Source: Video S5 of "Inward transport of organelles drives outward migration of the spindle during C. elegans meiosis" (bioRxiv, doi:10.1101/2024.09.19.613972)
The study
The authors film oocytes and meiotic embryos inside living, anaesthetised C. elegans hermaphrodites, and test what kinesin-1 and its cargoes do in positioning organelles and the meiotic spindle.

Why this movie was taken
The worm is unc-116(g-null), lacking kinesin-1 heavy chain in the germline (somatic cells are rescued by a transgene). It co-expresses two engineered proteins: K420::mKate::iLID, a kinesin motor domain without the cargo-binding tail, and TOMM-20::GFP::SSPB, on the mitochondrial outer membrane. iLID binds SSPB more strongly in 488 nm light, so the motor should be recruited to mitochondria. Left panel: merge, mitochondria cyan, the rest red. Middle: TOMM-20::GFP::SSPB (mitochondria), greyscale. Right: red channel, greyscale, showing K420::mKate::iLID, mKate::tubulin (spindle) and mCherry::PH (plasma membrane) together. Meiosis I in utero, single focal plane, focus adjusted by hand, 5 s between frames; printed clock (read as min:s) 00:00 to 33:15. Scale bar 10 µm.

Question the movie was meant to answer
With this motor as the only kinesin-1 heavy chain in the germline, where are the mitochondria and the meiotic spindle, and does either change position over time?

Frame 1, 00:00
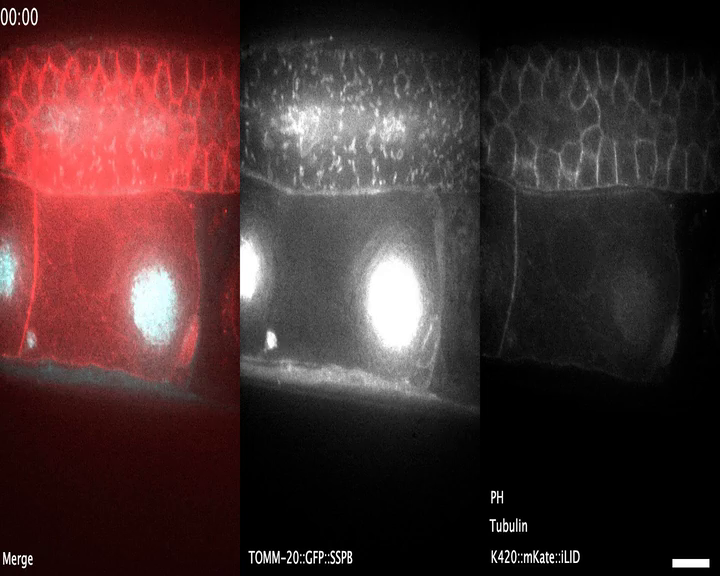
The gonad of this worm holds germline at two stages. Distal germ cells form a honeycomb outlined by mCherry::PH, with TOMM-20-labelled mitochondria as many small, scattered bodies plus denser patches in the core, probably the shared rachis. Below lie large proximal oocytes, separated by a plasma membrane.

In other work, kinesin-1 carries cargo toward microtubule plus ends; in C. elegans it packs yolk granules and mitochondria inward at ovulation, which is thought to force the spindle outward (PMC13692239). Here the only germline heavy chain is a tailless motor that should couple to mitochondria through iLID-SSPB, so the test is whether moving mitochondria alone also affects the spindle.

The oocyte's mitochondria are already gathered into one dense, nearly round mass about 16 µm across, off-centre and leaving most cytoplasm nearly empty. The neighbouring oocyte has a similar mass, so clustering preceded recording, perhaps through residual dark binding or earlier light. Faint mKate-channel signal over the mass fits motor recruitment, though GFP bleed-through could add to it.

The germinal vesicle is the round area near mid-cell, on the other side of the mass from the leading cortex, where the mKate channel is slightly darker than the cytoplasm; tubulin and motor are still shut out, so this is an oocyte before nuclear envelope breakdown. The bright lens-shaped body between the mass and the nearby cortex is therefore neither nucleus nor spindle, and may be adjacent somatic tissue.

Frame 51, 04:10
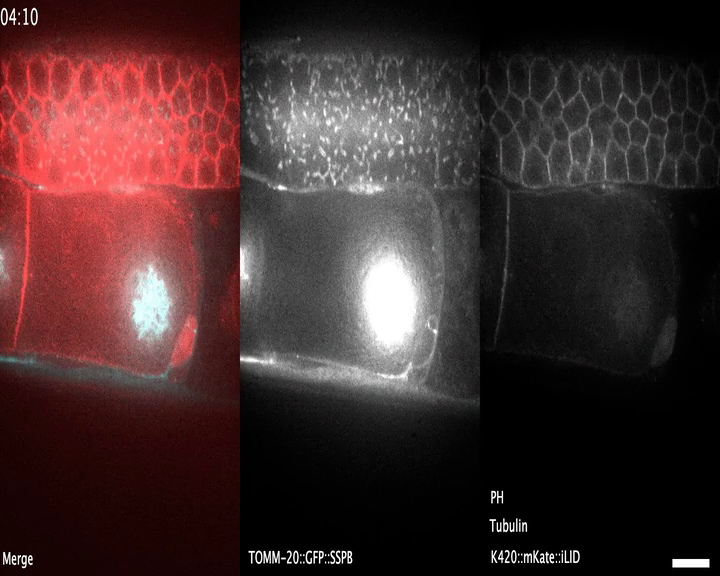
The oocyte keeps its mitochondria packed on one side: the TOMM-20 mass stays compact and beside the same end of the cell for four minutes, so clustering is maintained, with no sign of dispersal. Its slightly smaller, ragged bright core and the loss of a small satellite cluster near the neighbouring oocyte are weak evidence of movement, because the focal plane shifted; the germ cells overhead now show a more superficial honeycomb and the dense rachis patches are gone.

The germinal vesicle is still intact. It remains a faint round area in the mitochondria-poor cytoplasm, slightly darker than its surroundings in the mKate channel, so tubulin and motor have not entered. Its contrast is weaker than at the start (about 4% rather than 12% below the cytoplasm), which refocusing alone could explain. The oocyte has not begun nuclear envelope breakdown.

Fine TOMM-20 threads now trace the oocyte's outer edge and skirt the lens-shaped body, so it is probably part of a somatic sheath cell pressed against the oocyte.

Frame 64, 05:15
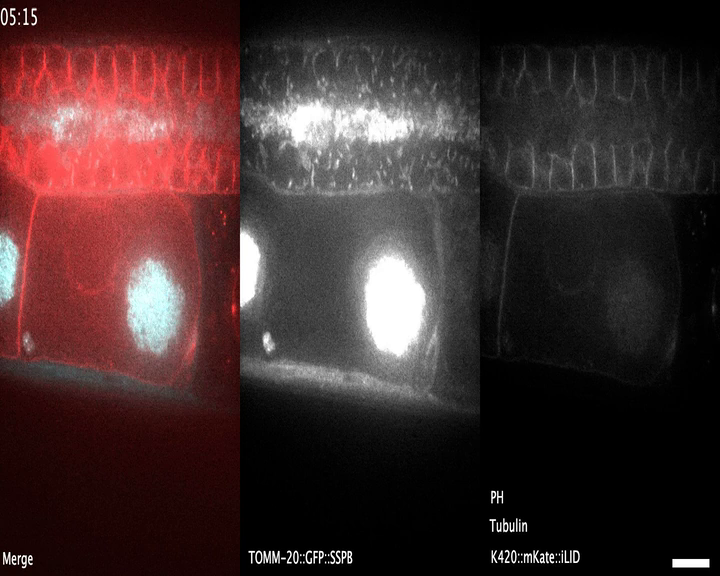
The oocyte keeps its mitochondria in the same packed mass, with no real rearrangement over this minute. Nearly all of the change comes from a deeper focus just before 05:15, which brings the germ cells' mitochondria-rich core back between two rows of cells. At this depth the TOMM-20 mass is a sharply bounded, nearly round body about 16-17 µm across at the same end of the oocyte. The small satellite cluster by the neighbouring oocyte is visible again too, so its earlier loss and the mass's apparent shrinkage were focal effects, not transport.

The germinal vesicle now shows a thin outline, about 13 µm across, beside the mass, and is no longer darker than the cytoplasm in the mKate channel. The deeper section through it could account for that, or a little tubulin and motor may be starting to leak in; the persistent rim suggests the envelope still stands. The mitochondria have gathered to one side of the nucleus rather than around it.

The lens-shaped body thins to a sliver at the oocyte's edge, as a superficial sheath cell would. No spindle is visible, so its position cannot yet be judged.

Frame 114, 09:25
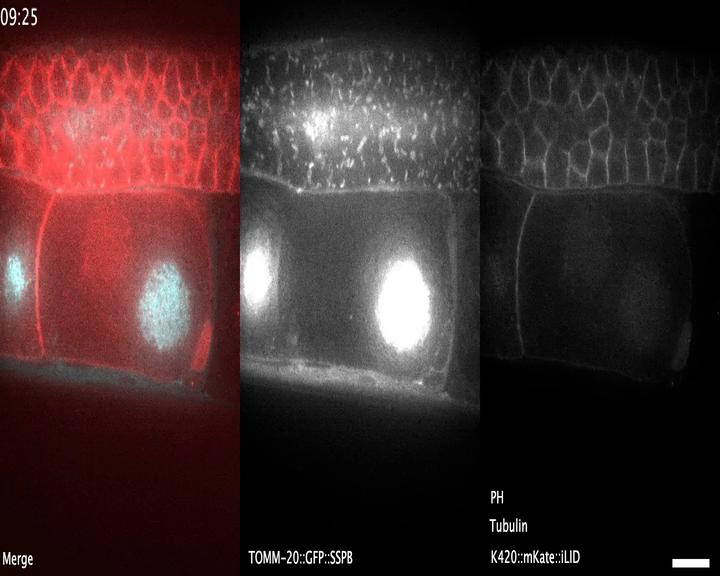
The oocyte is breaking down its germinal vesicle and beginning meiotic maturation. The curved nuclear outline fades by 06:40, and a short streak marks the area at 07:20, perhaps a folded envelope. Signal in the nuclear space, roughly level with the cytoplasm until then, rises to about a third above it by 08:00, when a partial rim remains on one side, and to about half above it by 09:25, when the patch is diffuse with no rim. In other C. elegans work, soluble tubulin concentrates in the nuclear space as the envelope becomes permeable and then forms a microtubule cage (PMC11222656). Drifting focus could alter the outline but not easily this steady enrichment. Tubulin is my best guess, since the motor shares this channel.

The mitochondria stay packed in the same mass, moving with the oocyte as the whole row shifts a few micrometres. The patch lies apart from the mass, and its upper edge is only about 2 µm from the membrane facing the germ cells, although its centre is about 9 µm away. Any spindle forming there would start apart from the mitochondria but not far from that cortex. No spindle is resolved yet.

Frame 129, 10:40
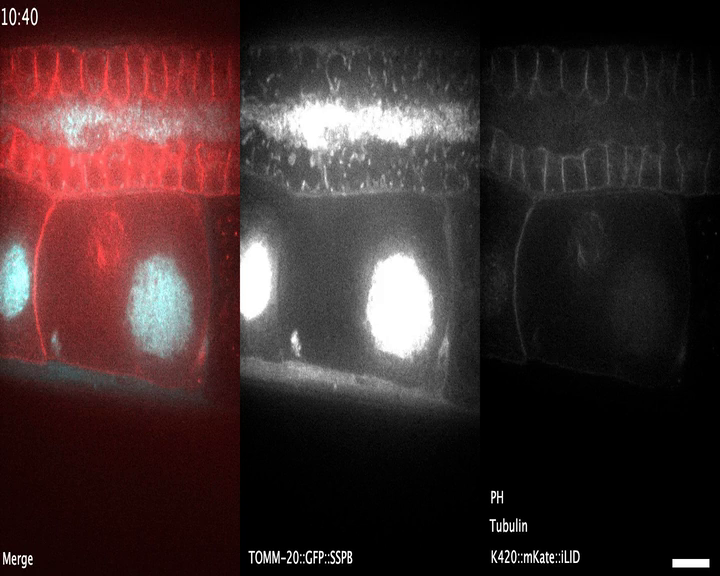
The oocyte is now assembling its meiosis I spindle, which strengthens the case that the germinal vesicle broke down. The first clear fibre appears within the diffuse patch by about 10:00, more follow by 10:30, and at 10:40 curved fibres form a loose, hollow array about 7-8 µm wide and 9-10 µm long. In other C. elegans work, oocytes lack centrosomes and build a microtubule cage just inside the disassembling nuclear envelope before organising poles (PMC7328010); this looks like that stage, though no chromosomes are labelled. The motor shares the tubulin channel and may also decorate the fibres. They appeared before the deeper refocus at 10:40, so focus alone does not explain them.

The spindle is forming away from the mitochondria, with its near end 4-5 µm from the packed mass and its far end about 3 µm from the cortex facing the germ cells. The mass remains at its end of the cell; its larger outline and the returning satellite cluster come from refocusing.

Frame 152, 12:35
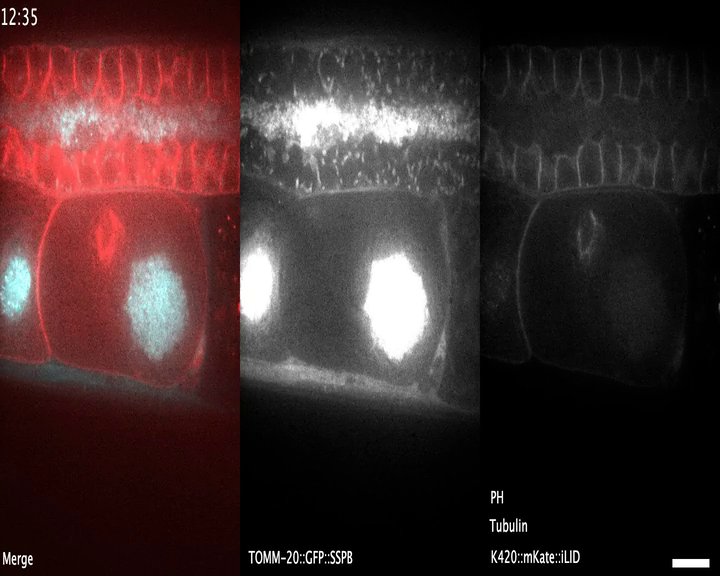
The oocyte's microtubules are condensing from a loose cage into a more compact, spindle-like array. The wispy fibres of 10:40 gather from about 11:20 into fewer, brighter bundles. By 12:35 they enclose a narrow space, the whole array about 8-9 µm long and 6 µm wide, probably containing the unlabelled chromosomes. In other C. elegans work, small pole foci form on the cage and coalesce into a bipolar spindle (PMC7328010). Slight tapering fits early pole organisation, but the array looked filled at 12:15 and hollow again at 12:35, so small focus changes affect its apparent shape.

The whole array has not approached the cortex: its near end is still about 3 µm from the membrane facing the germ cells. The mitochondria stay packed at their end of the cell about 5 µm away, so neither has relocated. The satellite cluster faded by 11:20, probably through refocusing as before.

The oocyte's corners look rounder, consistent with the cortical rearrangement of maturation. It has not been ovulated.

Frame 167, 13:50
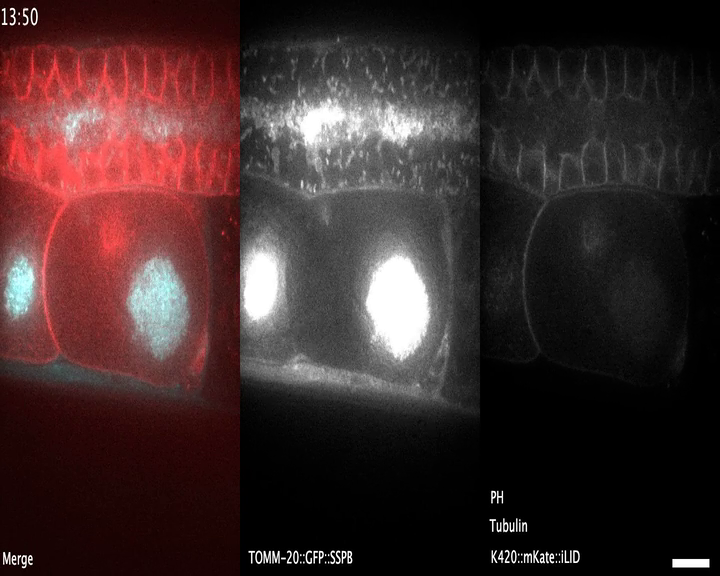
The oocyte is probably still building its spindle, but most of the array has left the focal plane. Its bundles stay distinct until about 13:00, pass through a rounder, fainter oval at 13:10, and blur by 13:40 into a hazy patch with only a weak outline at 13:50. The germ cells' outlines and rachis mitochondria change in parallel, so the plane is probably grazing the cage. Tilting of the array could contribute. True microtubule loss is less likely, because the haze persists in the same place, but this plane cannot rule it out or show whether poles are progressing.

The patch remains several micrometres from the membrane facing the germ cells, with no directed move toward the cortex. The mitochondria also hold their compact mass, and both shift only with the oocyte row, by about 2 µm. A faint TOMM-20 wisp sharpens near the oocyte's corner beside its neighbour, probably a few mitochondria outside the mass brought into focus rather than newly transported.

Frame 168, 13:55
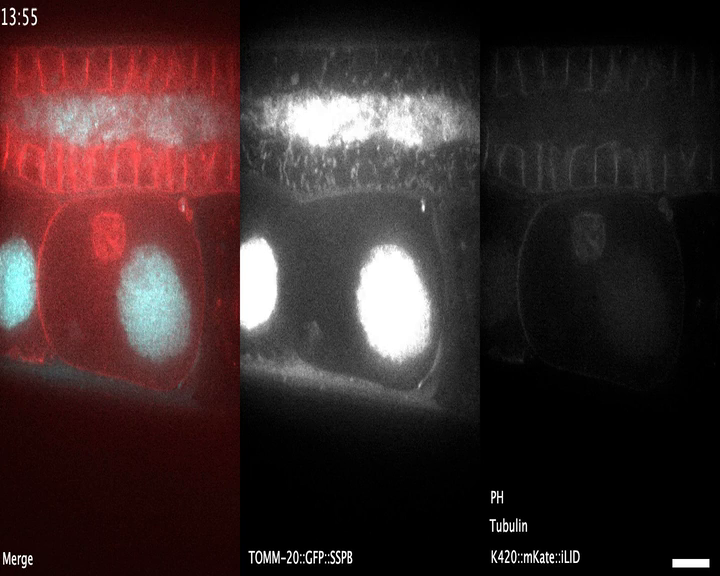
The oocyte's spindle is intact and still looks like a microtubule cage, so the haze at 13:50 reflected the focal plane rather than microtubule loss. One 5 s step reveals a sharply edged, blunt array about 9 µm across in both directions, with a bright rim and bundles running inside it. Microtubules could not plausibly build this so fast, and the germ cells' rachis and both oocytes' mitochondrial masses broaden at the same moment, as a deeper plane would produce. No two focused poles can be made out, which weakens my earlier reading of tapering as pole organisation.

The array remains about 3 µm from the membrane facing the germ cells, and its inner corner lies within about 2 µm of the mitochondria in this plane. The TOMM-20 mass, about 20 by 17 µm here, keeps its place. The corner wisp vanishes and another appears deeper in the row, again probably stray mitochondria entering and leaving focus.

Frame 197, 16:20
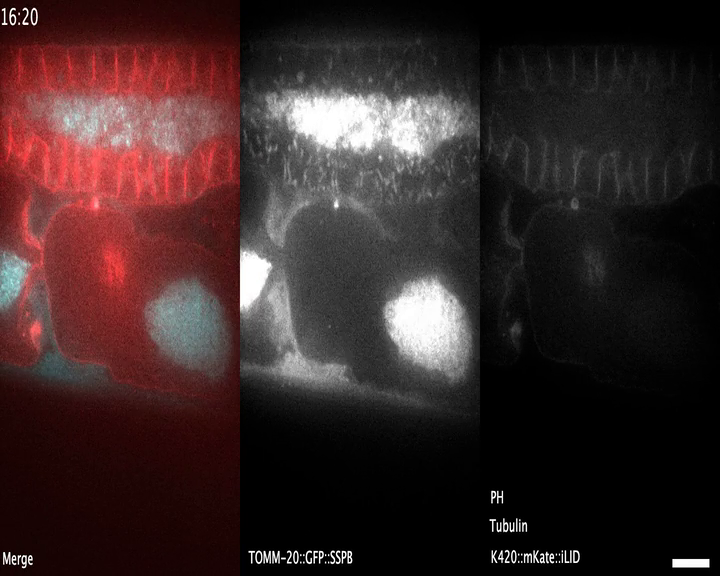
The oocyte is now being ovulated, its mitochondria-rich end leading. Sheath tissue, marked by diffuse TOMM-20 signal, bulges in beside the neighbouring oocyte around 14:45-15:10, relaxes by 15:30, then returns strongly at 15:55 and wedges between the two cells by 16:20. This fits rhythmic contractions of the smooth-muscle-like sheath, which in other C. elegans work help draw the dilating spermatheca over the oocyte. The main surge is brief: the mitochondrial mass hardly moves until 15:55, then travels about 10 µm by 16:20, while a bright spot on the flank slides back about 16 µm and a constriction forms around the cell, probably at the spermathecal entrance.

The squeeze deforms the mass but does not break it: it stretches from about 19 by 17 µm to about 23 by 12 µm at 16:15, then shortens again. It is probably carried by cell deformation and flow. Its dimming could be a depth effect.

The microtubule array shrinks to a fuzzy body about 6 µm across, although focus may contribute. It follows the flow about 6 µm, ending about 7 µm from the membrane facing the germ cells and about 9 µm from the mitochondria. This is probably passive displacement; nothing yet suggests transport to the cortex.

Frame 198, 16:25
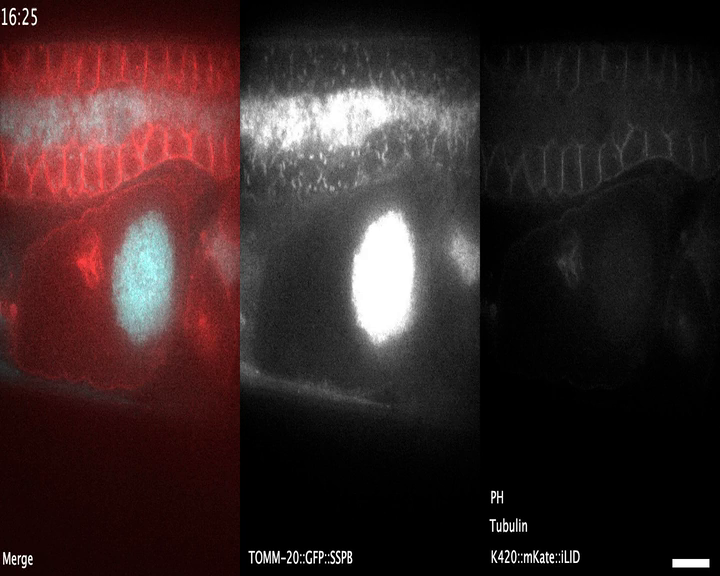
The oocyte keeps both its packed mitochondria and its spindle through ovulation, and this 5 s step mostly reflects the view being moved and refocused: the germ cells and rachis shift too, and the neighbouring oocyte's mass leaves the field. Real forward motion or reshaping of the oocyte may be mixed in but cannot be measured, nor can I tell whether entry into the spermatheca is complete. Just ahead of the oocyte lie a faint TOMM-20 patch and a separate membrane outline, probably the far spermathecal wall or valve and an older embryo beyond it.

At this depth the mitochondrial mass is sharply bounded and bright, about 21 by 16 µm, so its dimming at 16:20 was probably a depth effect rather than dispersal.

The spindle region is a bright, irregular array about 7-9 µm long, without two clear poles, so the narrowing I noted at 16:20 was at least partly focal. It lies about 3 µm from the mitochondria and 3-4 µm from the nearest membrane; both distances look shorter, but a new plane through a deforming cell is no evidence of transport to the cortex.

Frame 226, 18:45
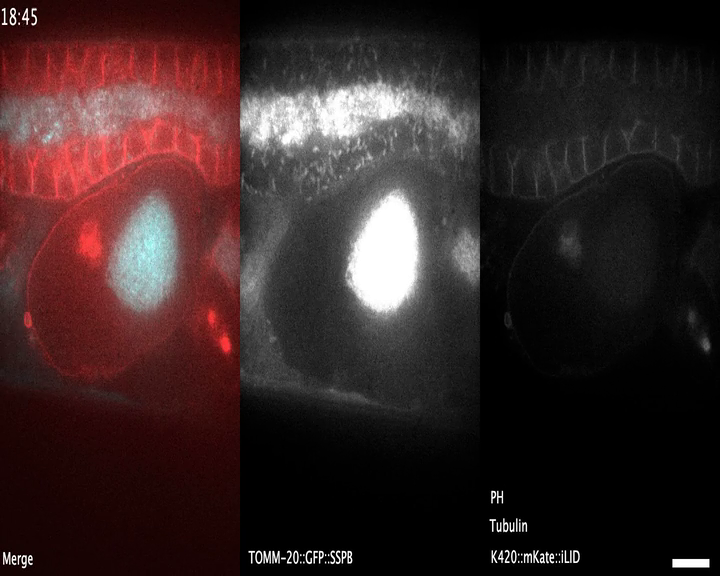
The oocyte has probably finished most of its passage into the spermatheca and is rounding up. By 18:45 its mCherry::PH membrane is a smooth, curved contour, while tissue with diffuse TOMM-20 signal fills in behind its trailing side. Spermathecal wall or sheath closing behind it would explain both, although neither full entry nor fertilization can be confirmed.

The mitochondria remain one compact mass, about 21 by 17 µm, and change little beyond a shift of 3-4 µm toward the germ cells as the cell bulges that way. They show no dispersal, so the packing outlasts the squeeze of ovulation.

The microtubule array opens into a hollow, triangular outline, about 8 µm long at 18:00, then becomes a compact patch about 6 µm across. This may be condensation toward a bipolar spindle, but tilt or focus could also shorten it, and poles are unresolved. It stays about 3-4 µm from the nearest membrane and about 3 µm from the mitochondria, with no approach to the cortex.

Ahead of the oocyte, two bright spots emerge within an older embryo, perhaps its polar bodies or centrosomes.

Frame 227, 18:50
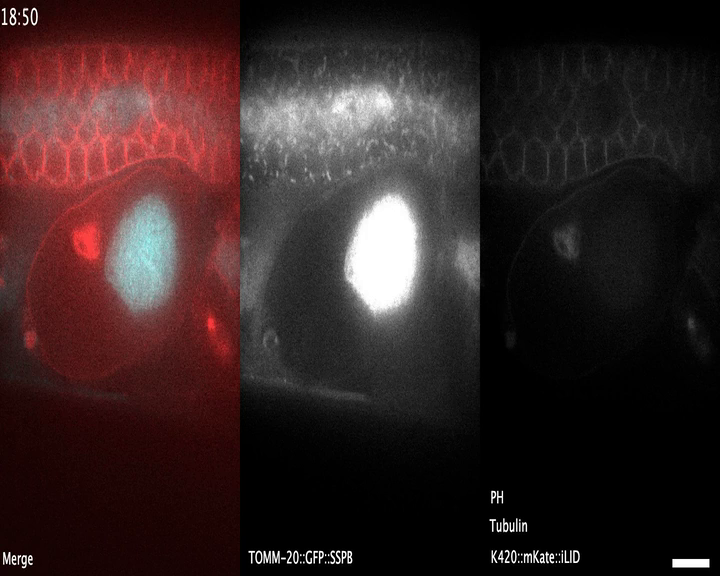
The oocyte's spindle still has a hollow organisation, so the compact patch at 18:45, which I read as possible condensation, was at least partly a focal effect. In one 5 s step it resolves into a bright-rimmed, roughly triangular array about 7 by 6 µm around a darker centre, probably the unlabelled chromosomes. The germ cells switch from the mitochondria-rich rachis to their superficial honeycomb at the same moment, so the plane moved. Two poles remain unresolved.

The TOMM-20 mass stays compact and in place; its blunter tip is probably a different slice through it. The spindle lies about 3 µm from the mitochondria and about 3 µm from the nearest membrane, so neither has relocated.

At the oocyte's trailing edge, a body about 3 µm wide appears with a TOMM-20 rim and signal in the mKate/mCherry channel. It could be a cell fragment or a piece of spermathecal tissue; this plane cannot identify it.

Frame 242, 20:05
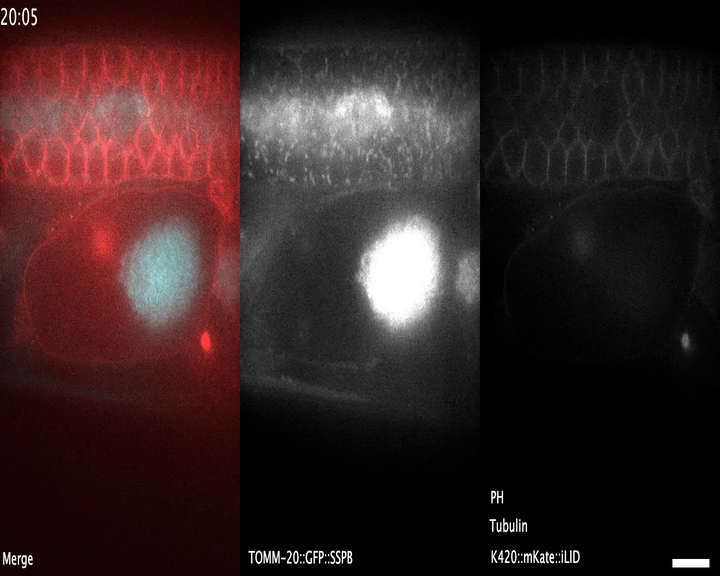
The oocyte is flattening into a smooth, egg-shaped cell, probably as the surrounding spermatheca confines it. Its mCherry::PH contour withdraws from the germ cells it had been pressing into, so its width falls from about 37 to 29 µm, while its leading membrane comes into view and the cell reaches about 50 µm in length.

The mitochondria move steadily by about 6 µm with this reshaping, away from the germ cells and toward the leading side. The TOMM-20 mass, nearly round at 18:50, becomes slightly longer along the cell, about 21 by 16 µm, without shedding mitochondria, so passive carriage explains the shift better than motor transport.

The spindle keeps its hollow outline until about 19:15, then blurs into a faint patch by 20:05. Germ-cell outlines change in parallel, so it is probably leaving focus rather than disassembling or shortening. It remains a few micrometres from the mitochondria and about 3 µm from the nearest membrane, with no measurable approach to the cortex.

The TOMM-20-rimmed trailing body breaks up and fades, and the bright spot ahead of the oocyte comes and goes; focus could explain both.

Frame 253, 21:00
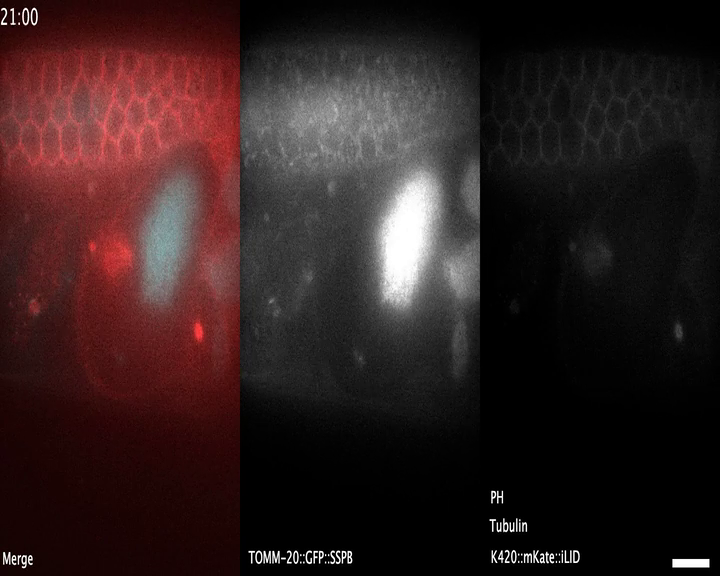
The oocyte is probably being pushed out of the spermatheca into the uterus. After a focal jump by 20:15, its trailing end is drawn forward by roughly 15 µm within a minute, tissue fills the space left behind, and the cell packs up between the germ cells and the older embryo ahead. In other work, the spermatheca contracts behind the fertilized egg and expels it through a second sphincter; about four to five minutes after the surge at its entrance, this fits. The sphincter itself is not seen, so another squeeze inside the spermatheca remains possible.

The TOMM-20 mass becomes a slender oval about 22 by 12 µm, partly through the focal jump and then by steady narrowing. It stays packed, as expected for cohesive mitochondria deforming with the cytoplasm.

The spindle reappears as a compact, mottled patch about 9 by 6 µm, so its earlier blur was focal. It drifts about 6 µm toward the leading side, alongside the mitochondria. It now looks about 3 µm from the trailing membrane, but that membrane has advanced toward it, so this is not evidence of transport to the cortex.

Small TOMM-20-positive bodies behind the oocyte could be sperm or cell fragments; fertilization cannot be judged.

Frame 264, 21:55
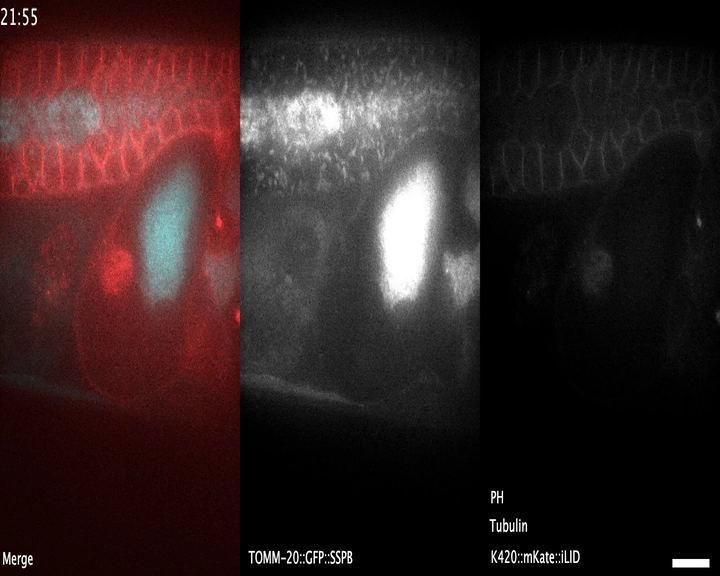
The cell has paused in shape after its last squeeze, with mitochondria and spindle holding their arrangement for nearly a minute. Until 21:45 the TOMM-20 mass barely changes. A deeper plane by 21:55 then brings the germ cells' rachis mitochondria into view, yet the mass is still a single oval about 22 by 13 µm, so its packing extends through depth.

The same plane sharpens the spindle from a fading haze into a compact patch about 9 by 7 µm, without a clear hollow or two poles. It remains about 3 µm from the mitochondria and about 2 µm from the trailing membrane. That is closer than the 3-4 µm measured during passage, but the cell has just been reshaped and contact with the cortex is not seen.

Behind the cell, diffuse TOMM-20 signal surrounds a round dark area, probably the nucleus of a spermathecal or sheath cell now filling the space the cell has left. The small bodies I called possible sperm or fragments fade at this depth, so their identity stays open. The bright spots ahead appear in new places, probably different structures in the new plane.

